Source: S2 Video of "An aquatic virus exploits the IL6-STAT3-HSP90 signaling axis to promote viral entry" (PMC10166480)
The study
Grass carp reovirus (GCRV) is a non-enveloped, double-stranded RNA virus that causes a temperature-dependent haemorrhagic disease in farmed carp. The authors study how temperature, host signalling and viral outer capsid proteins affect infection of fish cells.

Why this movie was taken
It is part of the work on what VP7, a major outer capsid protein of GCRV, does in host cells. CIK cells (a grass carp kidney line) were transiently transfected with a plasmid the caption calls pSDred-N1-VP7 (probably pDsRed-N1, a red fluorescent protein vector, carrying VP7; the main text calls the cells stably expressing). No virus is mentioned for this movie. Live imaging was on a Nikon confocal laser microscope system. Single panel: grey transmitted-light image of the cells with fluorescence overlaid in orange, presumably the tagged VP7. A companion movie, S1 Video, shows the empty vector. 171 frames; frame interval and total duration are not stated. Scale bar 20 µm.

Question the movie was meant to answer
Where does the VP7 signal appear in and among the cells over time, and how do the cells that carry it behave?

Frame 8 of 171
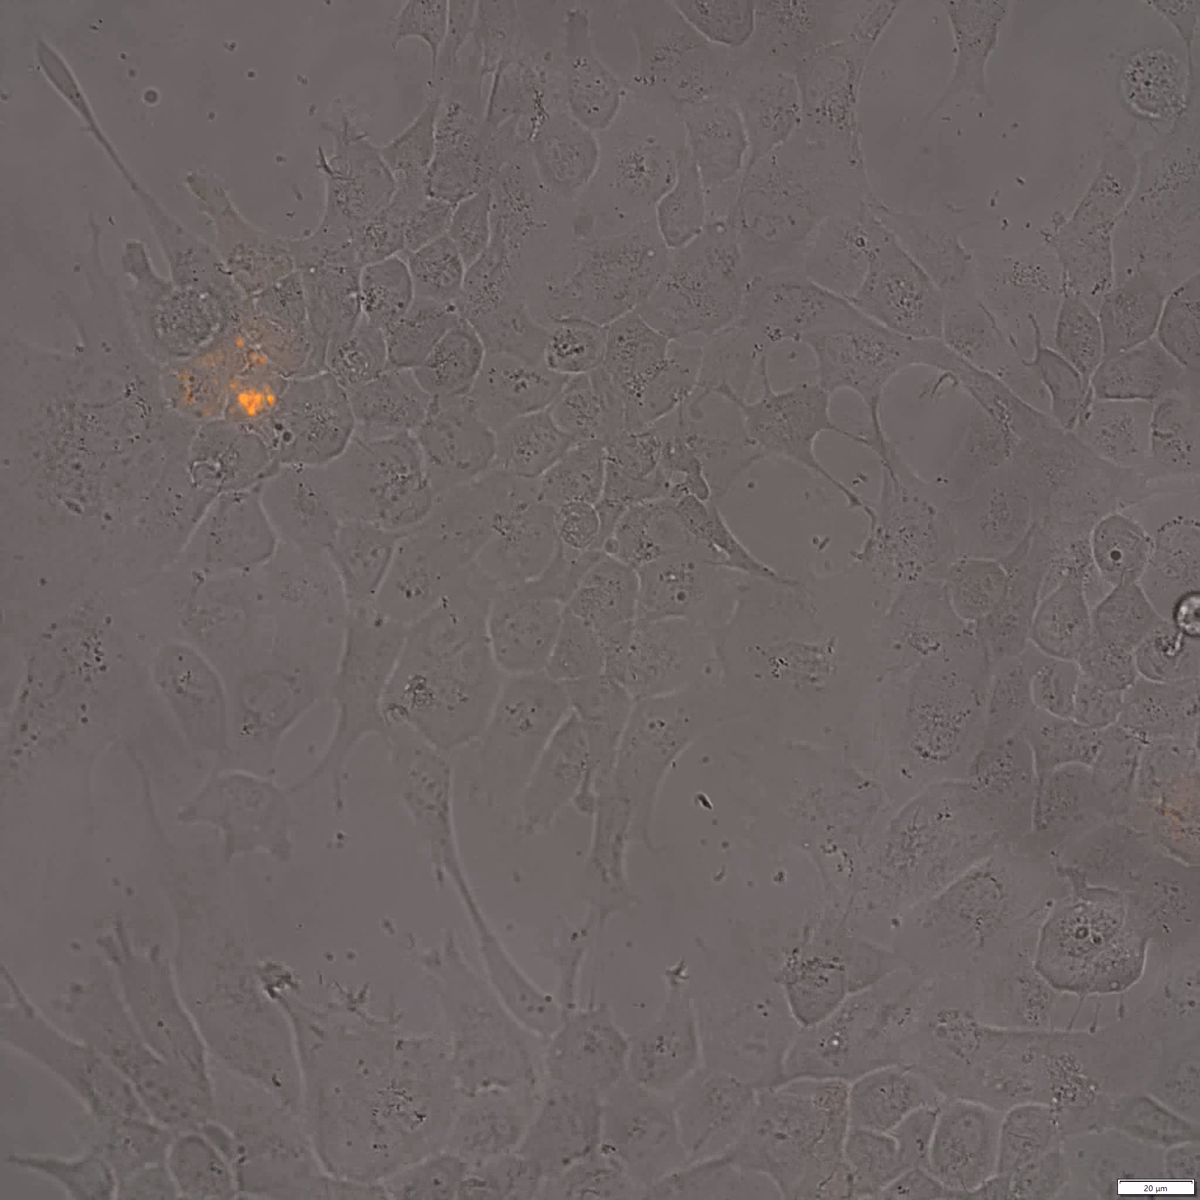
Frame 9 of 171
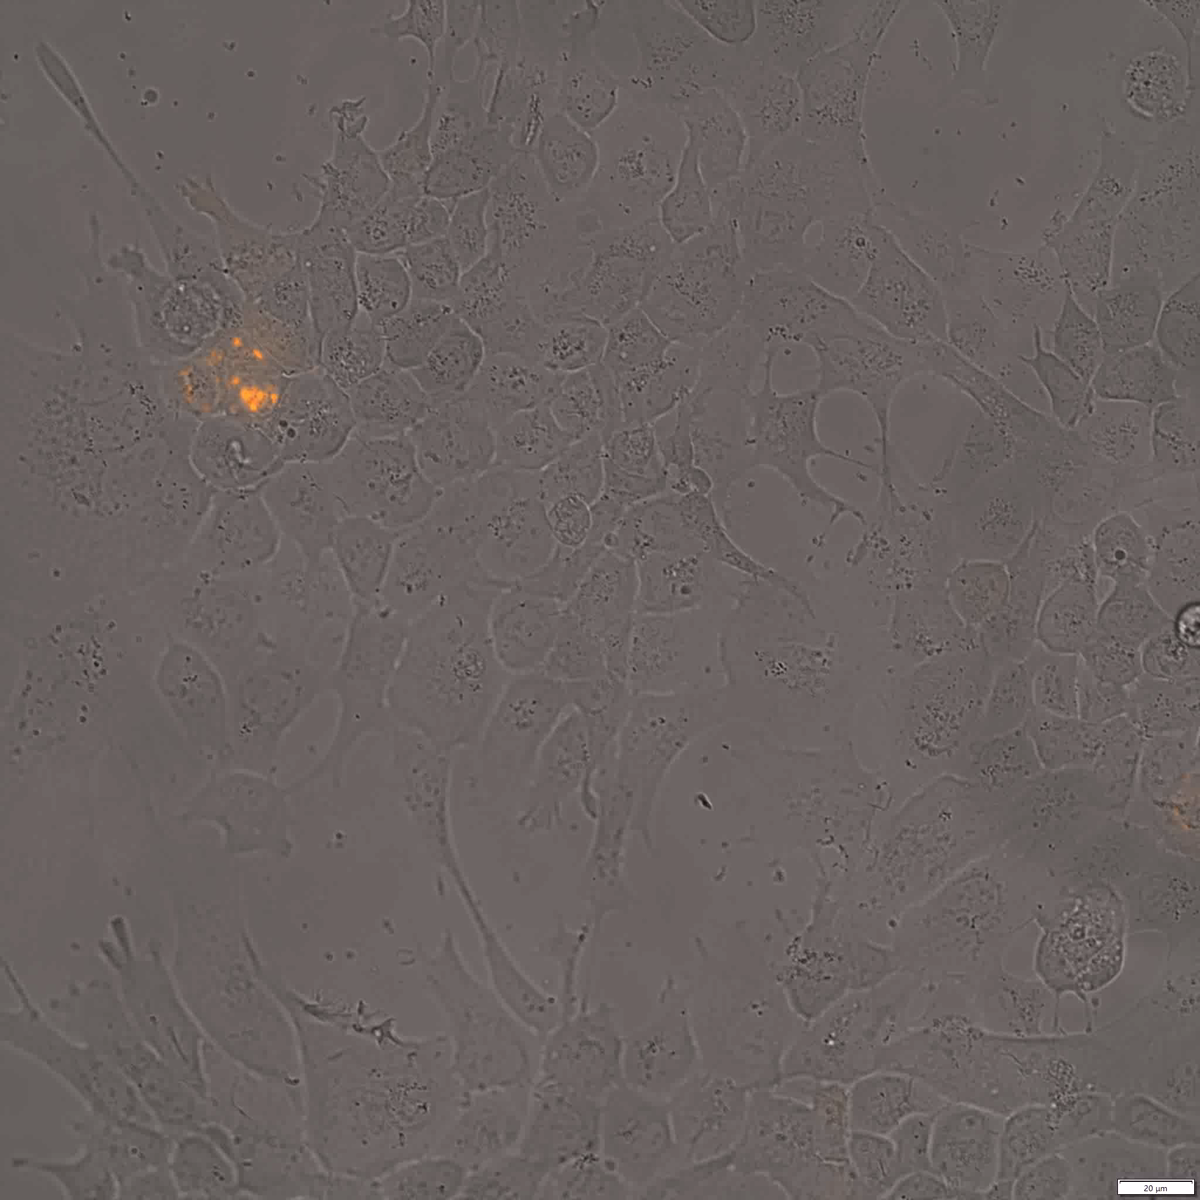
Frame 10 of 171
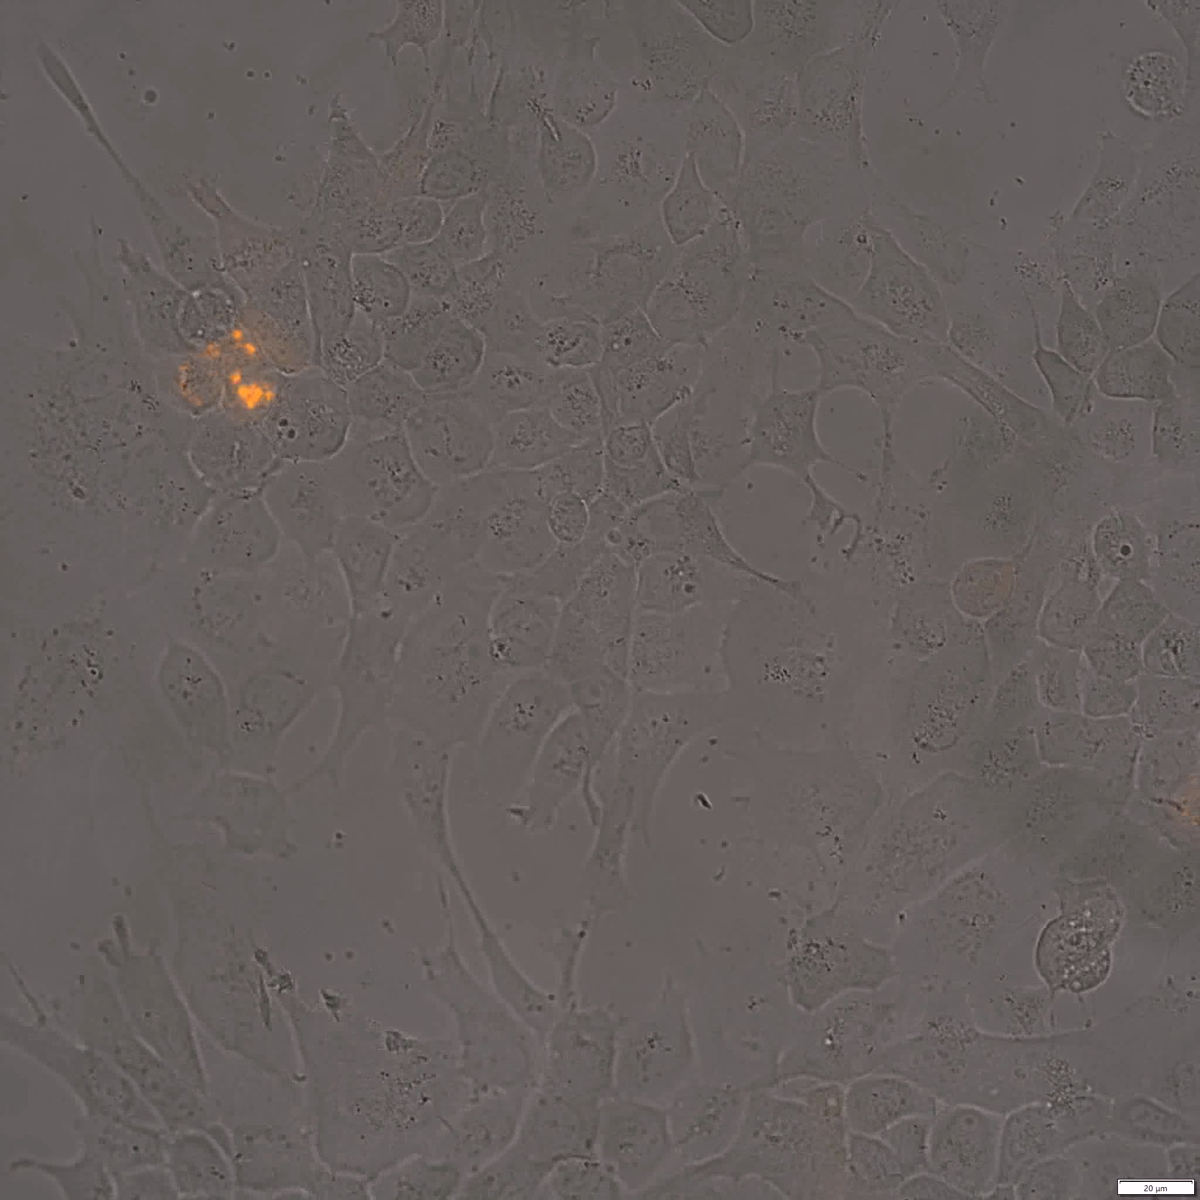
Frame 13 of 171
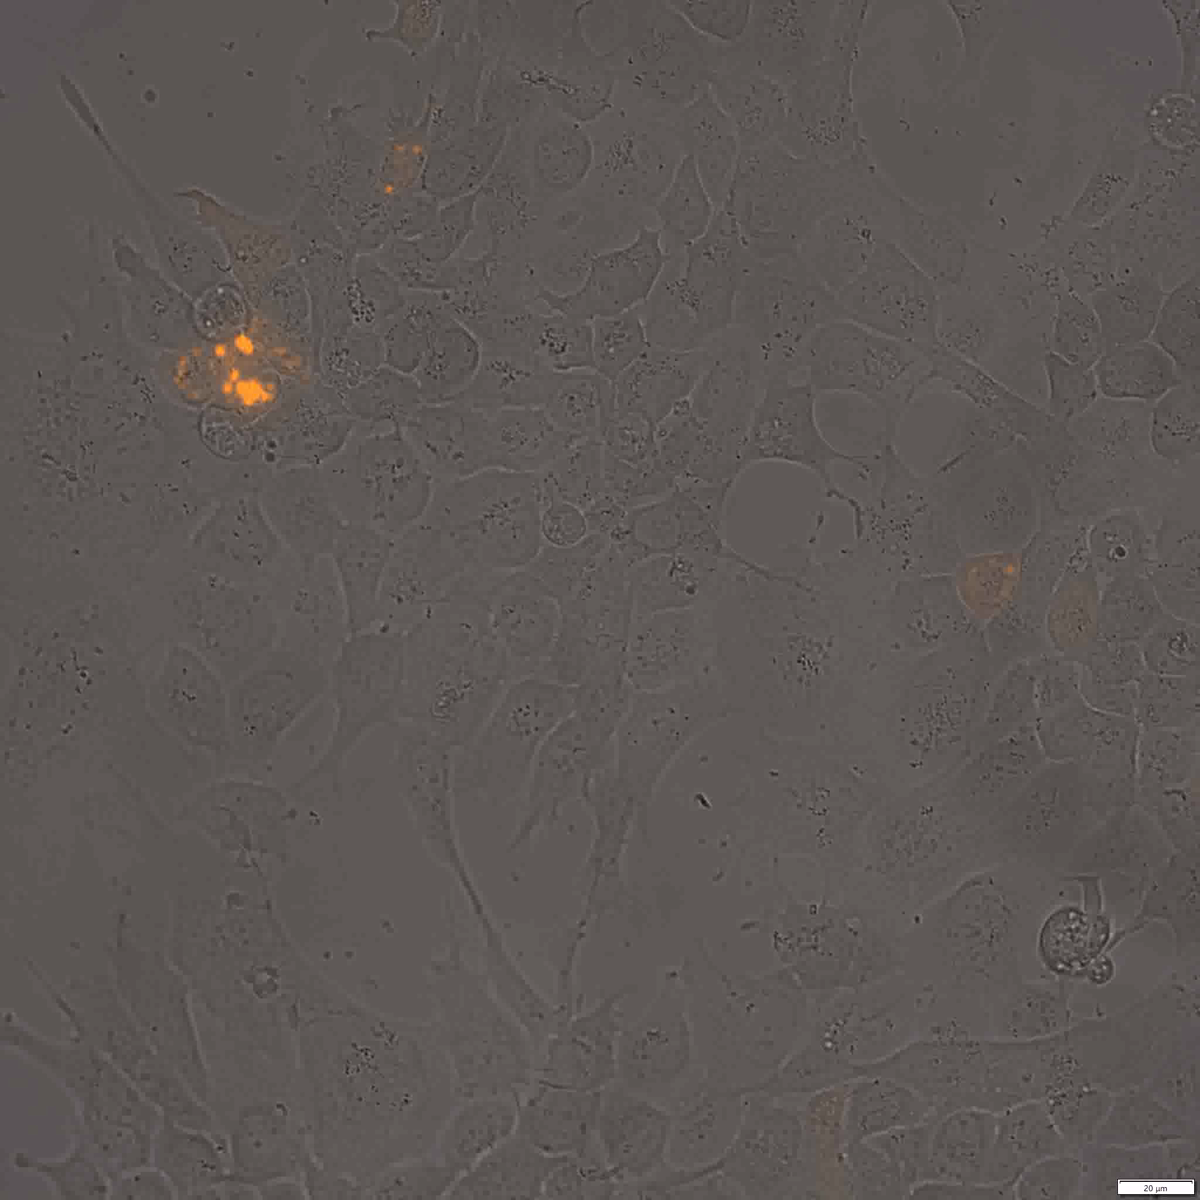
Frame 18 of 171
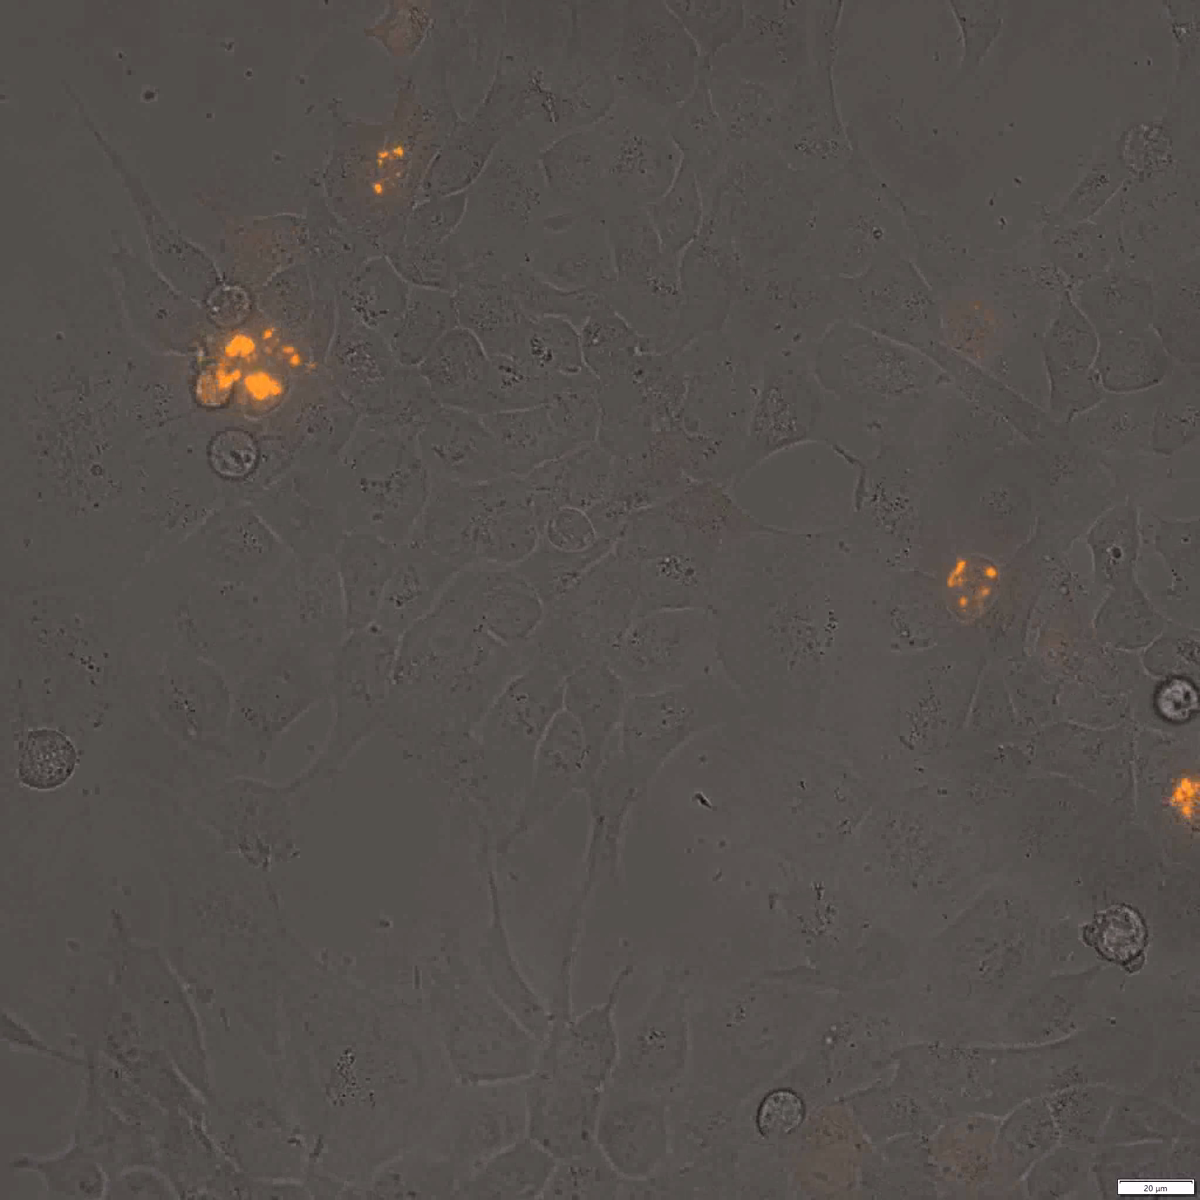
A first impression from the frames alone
VP7-DsRed goes from diffuse to granular at very different times in different cells, sometimes only when the cell shrinks. Frames show haze turning into discrete granules in several separate cells. Some switch early while spread (frames 8-20), the edge cell does so only around 86-98, and the polygonal cell stays smooth for roughly 50 frames and shows granules as it contracts (about 151-161). In the notes' comparison, DsRed alone stays smooth. Known: condensation or aggregation of a protein is concentration dependent. Inference: VP7 forms assemblies above a threshold that can be reached by synthesis or by loss of cell volume. Delivery to vesicles is the main alternative.

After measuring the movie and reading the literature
Diffuse viral protein clumps, sometimes as cells collapse
In ten fish cells followed, a red-tagged virus shell protein first spread evenly and then gathered into bright granules, in six while the cell was still spread and in four only as the cell suddenly collapsed; what triggers the switch was not tested.

What cannot be tested here comes first: the trigger. There is no volume, death, vesicle or monomeric-tag measurement, no second VP7 movie, and the one threshold test possible in displayed units went against a common threshold.

VP7, an outer capsid protein of grass carp reovirus, is fused to DsRed in fish kidney cells without virus. Of ten cells followed, six turned from haze to granules before collapse, at displayed haze of about 9-16 in five and 37 in the edge cell, which had already rounded moderately. Four switched with collapse. The polygonal cell is the clearest: smooth at 20-22 for 30 frames, contracting from 152, granular by 153-155, with area down about 2.5-fold and peak up about six-fold. Its total rose by up to 29% in passing and then fell back. An eleventh, very faint cell rounded without clear granules, so 4 of 5 collapsing hazy cells switched.

In the DsRed-only control, two cells clearly followed through rounding formed no discrete granules. The lobe of one is filled (90-123 against 197 in its body), while the blebs of the polygonal VP7 cell hold 8-13 against about 100. That is one cell each, and thin blebs also look dim.

Measurements against this reading: control texture is not flat. In green minus blue the bottom cell rose from 0.067 to 0.113 by frame 92, the middle cell from about 0.05 to 0.107, and an early pair from 0.12 to 0.205, although the latter two tracks were contaminated by neighbours. The VP7 polygonal cell reached 0.25-0.28, so the gap is real but smaller than the images suggest. The bottom control cell's masked area fell only 27% (6990 to 5103 px, glow included), a milder contraction than the VP7 cell's. Up to 17% of its pixels were saturated in red.

Haze is not concentration, so a true threshold is not excluded; projected area is not volume, so shrinkage as the cause is not shown. A change in the dying cell is an equally good guess. Untagged VP7 alone was diffuse in Vero cells, so tetrameric DsRed may contribute.

The source paper shows clustered VP7 against even vector and reads it as neighbours pulled together. The nearest paper opened describes VP7 signals fusing into bigger condensates. What is left is the variable smooth phase and, in four cells, its ending with collapse.

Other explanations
1. One concentration threshold reached by synthesis or shrinkage (first reader), about 20%. For: haze precedes granules in 10 of 10; the faintest rounding cell stayed almost smooth. Against: four-fold spread of onset haze; long smooth plateau; area is not volume.

2. Another change in the stressed or dying cell triggers the four late switches, about 40% for those four. For: abrupt rounding, blebbing in the polygonal cell. Against: no marker; 1 of 5 collapsing cells did not clearly switch; says nothing about the six others; order of contraction and granules resolved only to 1-2 frames.

3. Delivery to endosomes, lysosomes or autophagosomes, about 20% early, 10% late. For: early granules discrete, around the cell centre. Against: abruptness of the late switch. No markers.

4. Tetrameric DsRed linking VP7, about 50% as a contributor, compatible with 2. For: untagged VP7 alone is diffuse in Vero cells, free DsRed diffuse here. Against: different cell line and fixation; monomeric tag untested.

5. Optics: rounding piles up or focuses existing dots, about 15%. For: texture also rises somewhat in control cells. Against: in-focus smooth frames 124-131 and two controls without discrete granules.

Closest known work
Nearest opened: PMC10269764 (sister paper, pDsRed-N1-VP7 with HSP70 in GCO cells): 'scattered aggregate signals were observed at first and fused into bigger condensates over time'. Same: granules that grow and fuse. Left as new: the smooth phase before granules, its very different length between cells, and the switch with collapse in four cells.

PMC10166480 (opened, source): clustered VP7 against even vector.

PMC4418822 (opened): untagged VP7 alone is diffuse in Vero cells; differs from the fusion here.

PMC4752286 (opened) and PMC9148132 (opened): no VP7 granules in the passages read.

PMC5342341 (opened): tetrameric DsRed aggregates in mice; free DsRed is diffuse here.

PMC7948973 and PMC7921423 (not opened, abstracts): condensation of other proteins upon imposed hyperosmotic shrinkage; same general kind, different protein and an imposed volume change.

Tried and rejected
One common haze threshold: not supported in displayed units. Lasting new synthesis as the cause of the polygonal switch: not supported (1 cell). Saturation: rechecked with green minus blue. Repeated frames: smallest frame-to-frame differences 1.15 and 1.18, no exact repeats. 'Nearly all VP7 leaves the soluble pool', from the dark blebs: narrowed, since it rests on one cell and thin blebs. Automatic tracking of the right-hand spread cell and of the small control cells: contaminated by neighbours. Converting frames to hours: not attempted.

